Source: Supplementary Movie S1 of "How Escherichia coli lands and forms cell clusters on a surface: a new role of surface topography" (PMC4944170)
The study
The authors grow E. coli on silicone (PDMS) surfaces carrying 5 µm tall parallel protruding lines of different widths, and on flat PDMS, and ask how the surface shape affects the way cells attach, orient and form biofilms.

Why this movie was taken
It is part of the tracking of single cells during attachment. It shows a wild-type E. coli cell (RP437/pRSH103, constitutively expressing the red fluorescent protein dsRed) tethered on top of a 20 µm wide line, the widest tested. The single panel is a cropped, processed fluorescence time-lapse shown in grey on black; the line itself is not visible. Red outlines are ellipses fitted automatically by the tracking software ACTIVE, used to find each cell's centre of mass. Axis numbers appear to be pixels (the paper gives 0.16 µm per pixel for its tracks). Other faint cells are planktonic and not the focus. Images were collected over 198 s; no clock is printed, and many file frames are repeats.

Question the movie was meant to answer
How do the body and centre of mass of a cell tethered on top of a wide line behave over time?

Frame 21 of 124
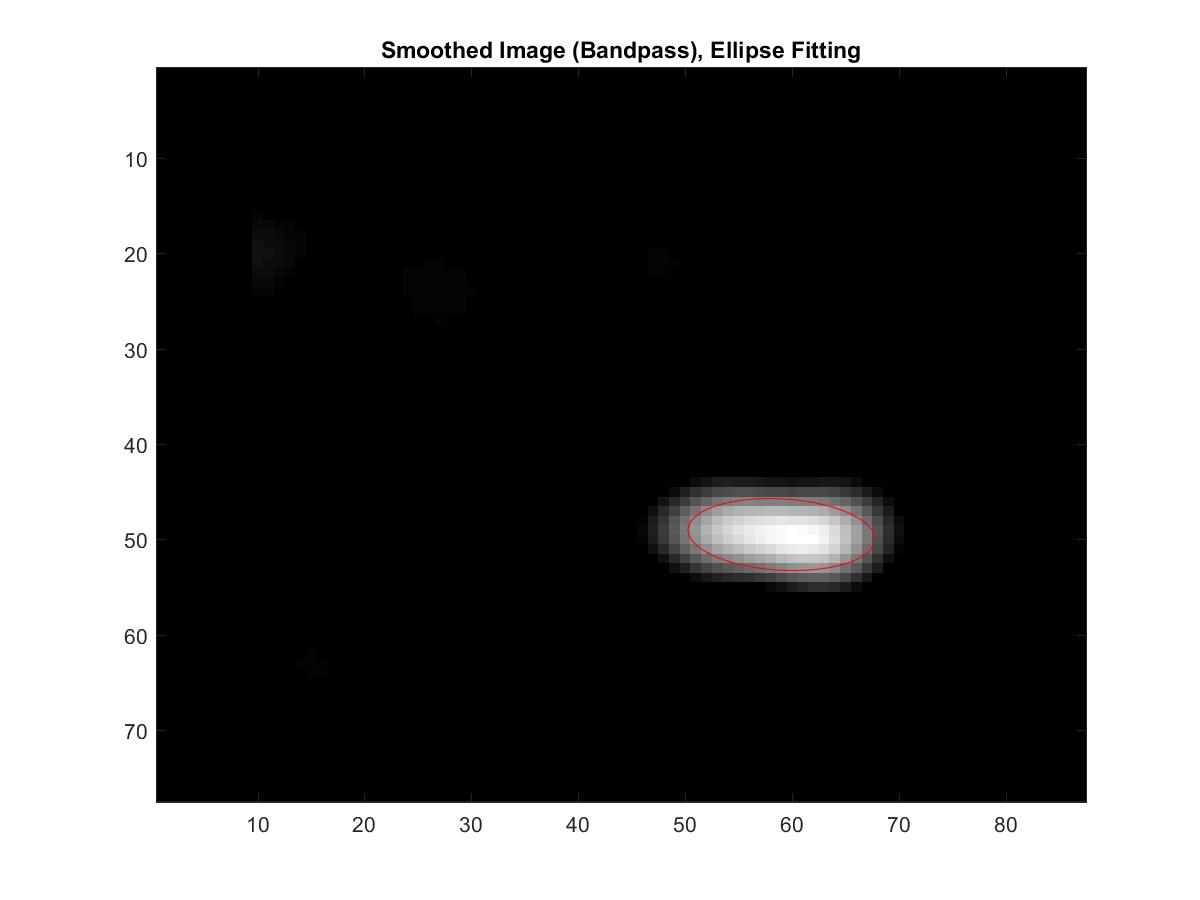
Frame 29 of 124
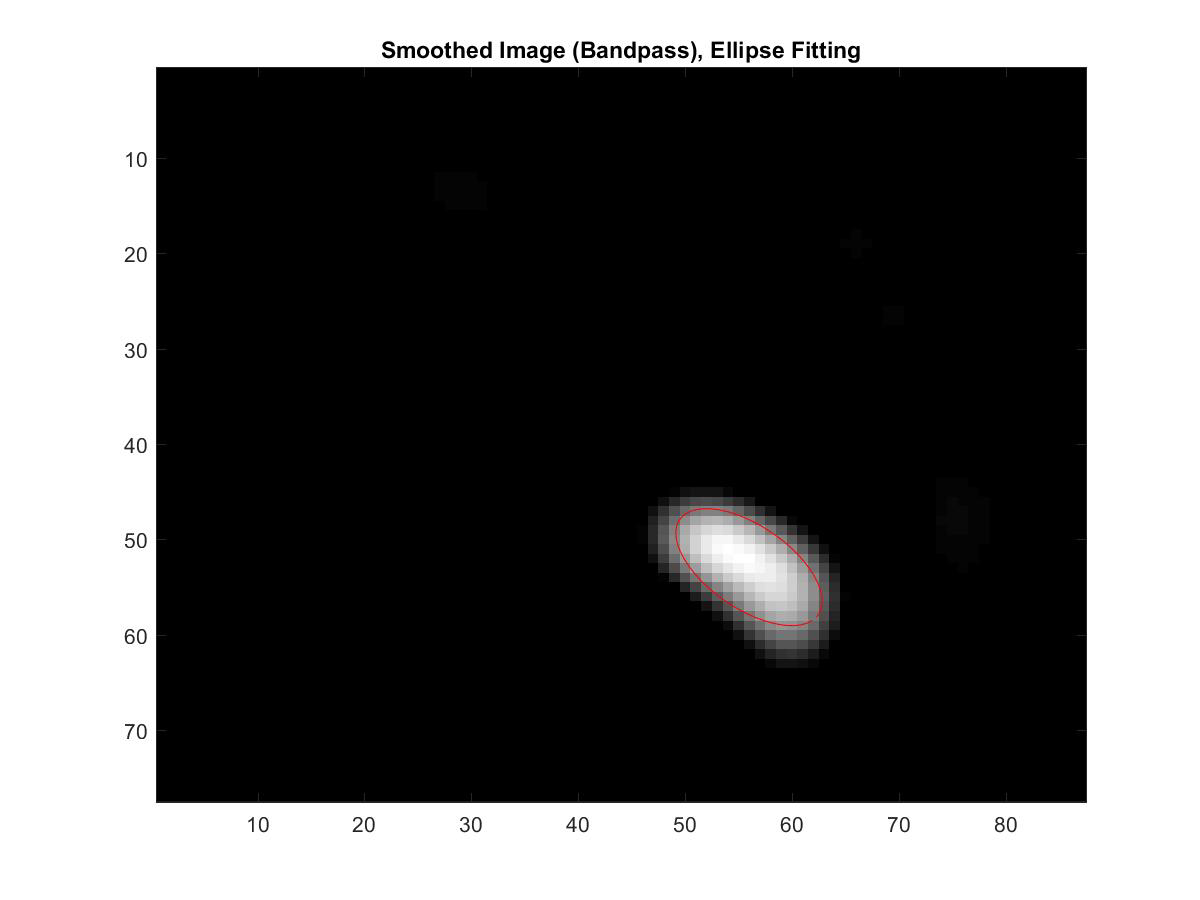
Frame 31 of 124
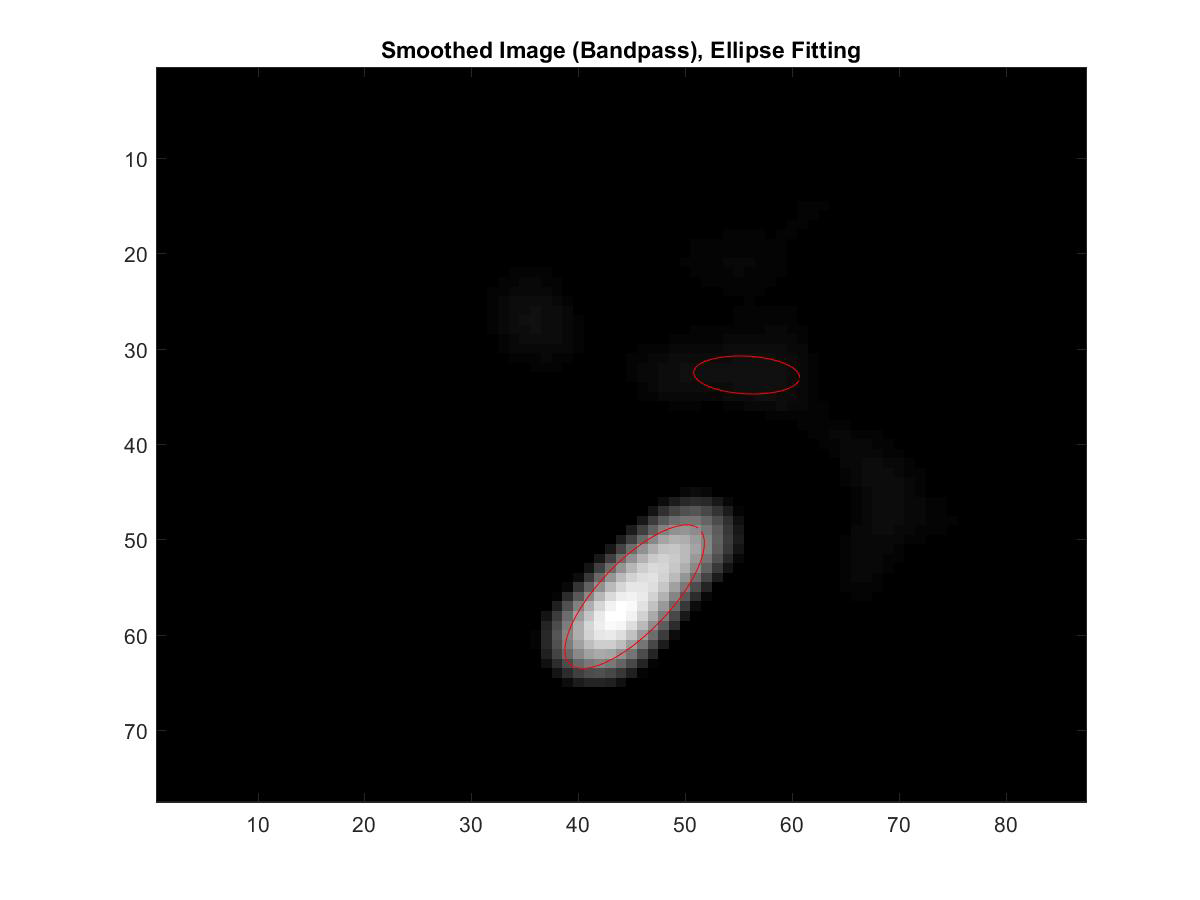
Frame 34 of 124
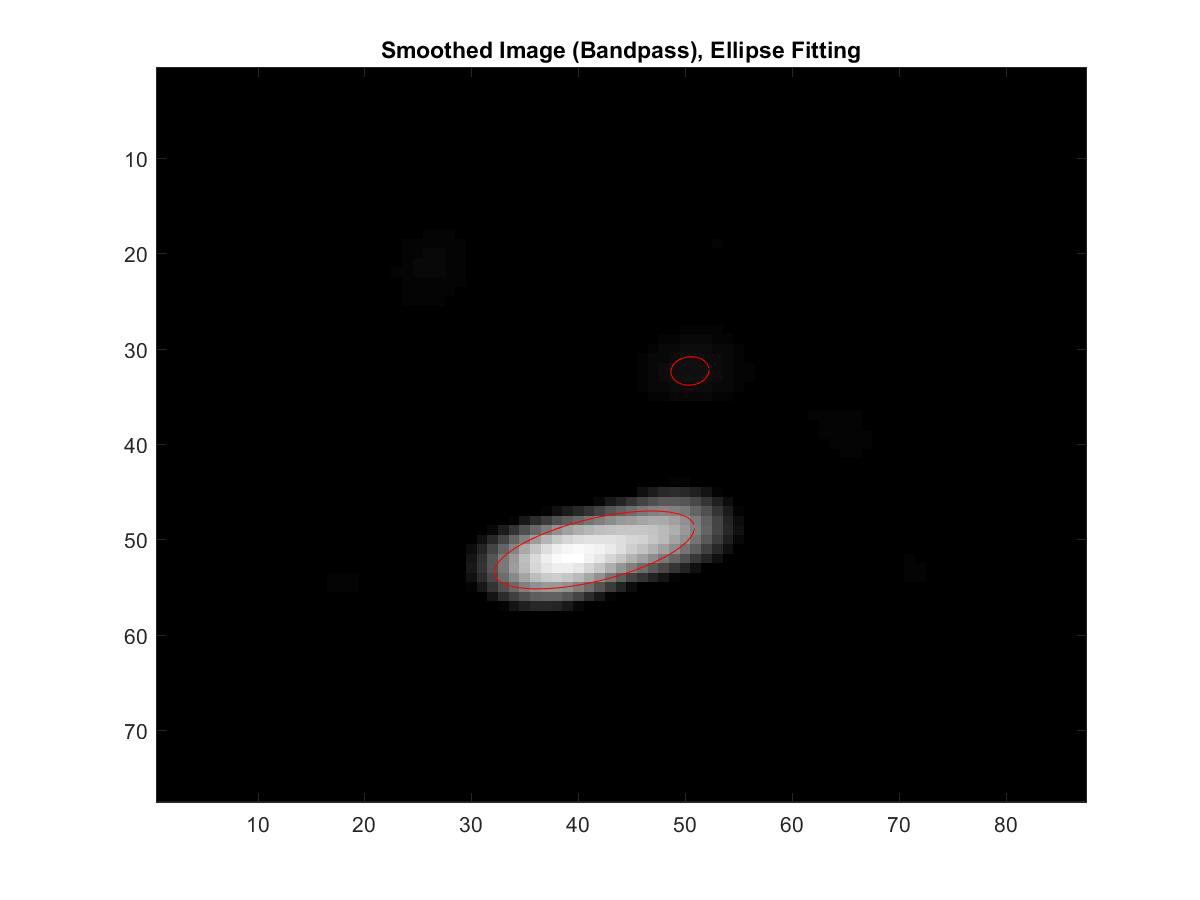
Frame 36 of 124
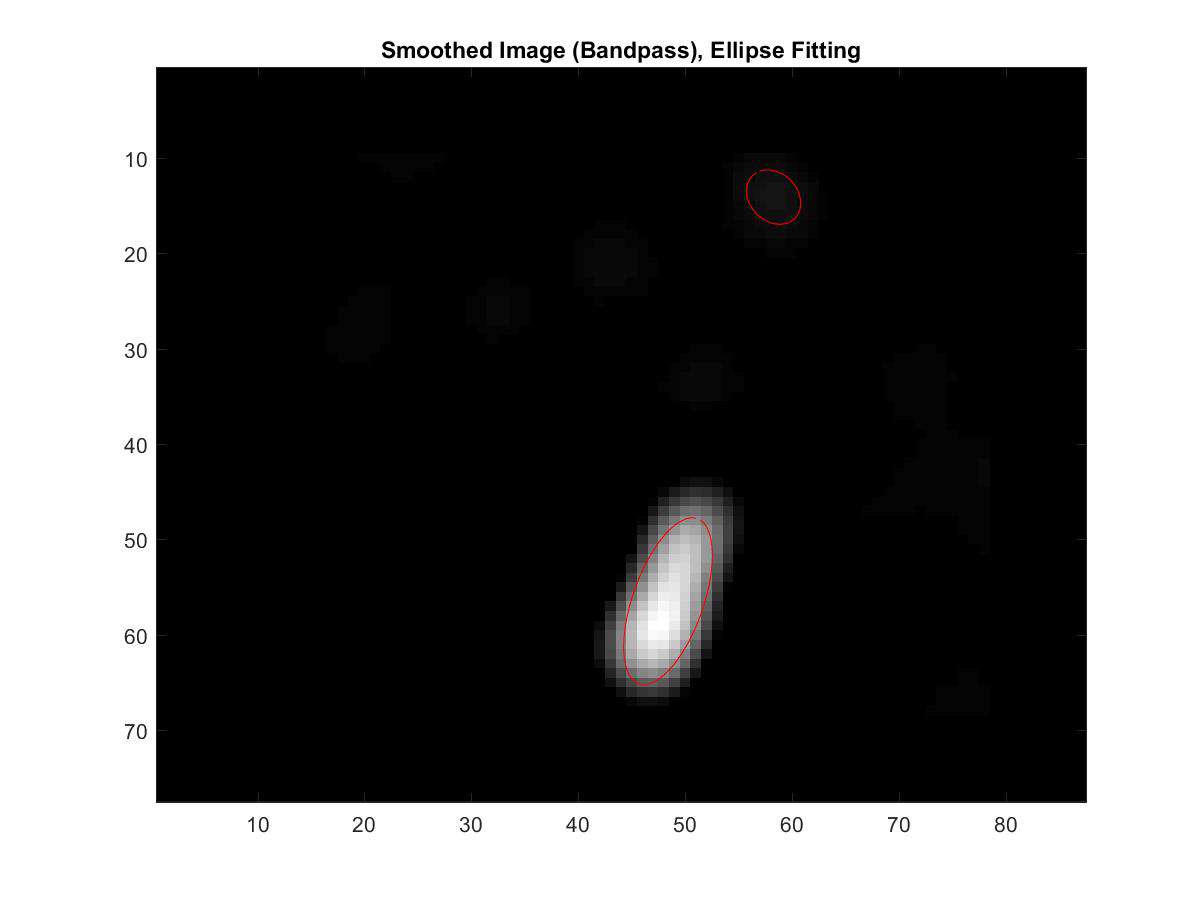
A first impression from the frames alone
Faint arcs ring the anchor at the free pole's reach, inside the sector the cell never seems to enter. Seen: thin curved streaks concentric with the held pole appear in frames 31, 32, 35 and most clearly 49, with fragments at a similar radius in 20, 25, 39, 44, 51, 53 and 56. They lie about 2.4-3.1 µm from the pivot, close to the free pole's reach. In frame 49 the arc covers much of the sector of roughly 110-115° into which the free pole never points in frames 1-62. Inference: the cell may whip through that sector in a small part of one exposure and then dwell elsewhere. The apparently restricted swinging would then hide full turns, and the later net rotation would be less of a change. Main alternative: the bandpass filter's dark rim around a bright rod trims out-of-focus haze into an arc. The arcs are missing in frames 58-62, when other faint signal is missing too, and this favours the filter explanation. Planktonic cells streaking past are also possible.

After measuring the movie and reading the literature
Faint arcs near tethered cell probably filter-carved glow
One clear and a few weak curved streaks around a single tethered bacterium are best explained by background light that the image filter erased close to the bright cell, and they do not show that the cell secretly whips through a full circle.

What could not be tested comes first: the raw frames, the exposure time and an immobile control are missing, and the one other movie has too little background to show arcs. Everything below concerns one cell.

A tethered E. coli swings about one pole on a wide silicone line. The first reader saw faint arcs about one body length from that pole and asked whether the cell whips, unseen, through a sector it seems to avoid. The arc in frame 49 is in the pixels: 2.7 µm from the pivot, 156 degrees long, at most 28 of 255 grey levels. The avoided sector in frames 1-62 is real too, 122 degrees wide. But arcs of 50 degrees or more occur in 6 of 124 frames and a long one in 1. About 62% of the long arc lies over directions the pole does visit, and in frames 20-56 faint signal is spread over most directions.

The filter explains the geometry best. It subtracts a local average, so faint light beside a bright cell is erased. Lit pixels drop to 0.02% at 7 pixels from the cell and rise to 4.4% at 12, and the empty zone moves with the cell. Around the held pole this margin happens to equal the free pole's reach. A cell beside one smooth glow gave the best fit to frame 49 (error 4.66, against 7.19 with no arc), and blurred neighbours make arcs about as often as seen.

Some results go against this. A thin curved streak, such as a passing swimmer, fits frame 49 almost as well (4.86). Frames 20-56 hold extra glow near the cell that random haze does not reproduce. Its source is unknown.

The whip fits worst (5.54), needs 80% of the exposure, and would visibly pinch the body. Sweeps of 10-30% scarcely improve on no arc, although short ones can reach 15-22 grey levels, higher than I first reported. Frame 49's held half is slightly bright (ratio 1.01, matched by 2 of 57 comparison frames) and arc frames lean that way (p=0.088), so a small smear is not excluded. When the cell later enters the sector, in 11 frames between 84 and 111, it is simply seen there.

So the arcs give no reason to discount the change from early swinging (net -128 degrees) to later turning (about +1,140, approximate because three steps exceed 90 degrees). Unseen turns between exposures remain possible at one frame per 1.6 s, but these arcs are not evidence for them. The paper discusses none of this. I judge the pattern a processing artefact acting on real background light, at about 75%.

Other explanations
1. A planktonic cell curving past in one exposure, about 18% for frame 49. For: streak fit above, r 17 px, 10% of the cell's brightness; other streaks occur away from the cell (frame 46; curved one in 68). Against: it would have to run concentric with the pivot by chance; it does not explain the pieces in the other 5 frames unless repeated.
2. Fast sweep of the tethered cell within an exposure, about 5%. For: radius matches reach; motion within exposures is visible in 3 of 124 frames (11, 82, 86); a simulated sweep also makes a crescent; frame 49's held/free brightness ratio is 1.01, equalled by only 2 of 57 comparison frames, and the 5 early arc frames lean higher than the rest (one-sided p=0.088, not significant). Against: the best of 2,184 sweeps fits worse than glow or streak (rms 5.54, r=0.58) and needs 80% of the exposure spent sweeping, which pinches the resting body, unlike frame 49. Sweeps of 10-30% barely improve on no arc (rms 6.89-6.31 v 7.19; peaks 15-22/255, only with a short 100 deg span). Sweeps of 115-360 deg at 10-30% peak at 0.3-6.4. Correction: my first report gave that as a general limit; it is not.
3. The cell's own wide optical halo, about 1%: 0-1.6/255, no arc.

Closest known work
PMC4944170 (opened; source): same cell; attributes other faint objects to planktonic cells; says nothing on arcs. PMC10381017 (opened) is the nearest other paper: tethered E. coli on glass rotate with pauses and reversals, scored by orientation per frame; same type of motion, no filtered background arcs and no hidden turns. PMC6079164 (abstract only): tethered-cell speed in both directions. Searches for ACTIVE and for bandpass rims found nothing relevant; the rim of a box-subtracting filter is established knowledge, reproduced here by simulation. Nothing biological is left as new.

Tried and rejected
Own optical halo, uniform haze or rod alone: no arc. Circle versus clearance around the held pole: undecidable, as the filter margin there nearly equals pole reach. First S2 clearance run faulty, redone. Held/free ratio of the best-fit sweep (0.67) is not usable: the pinched body breaks the half-way split; the earlier 2.2 at 60% and 1.20 at 20% hold only for that one 160 deg sweep. Lab-fixed glow in one place: not supported; extra signal in frames 20-56 is spread over most directions, and low in frames 57-74.

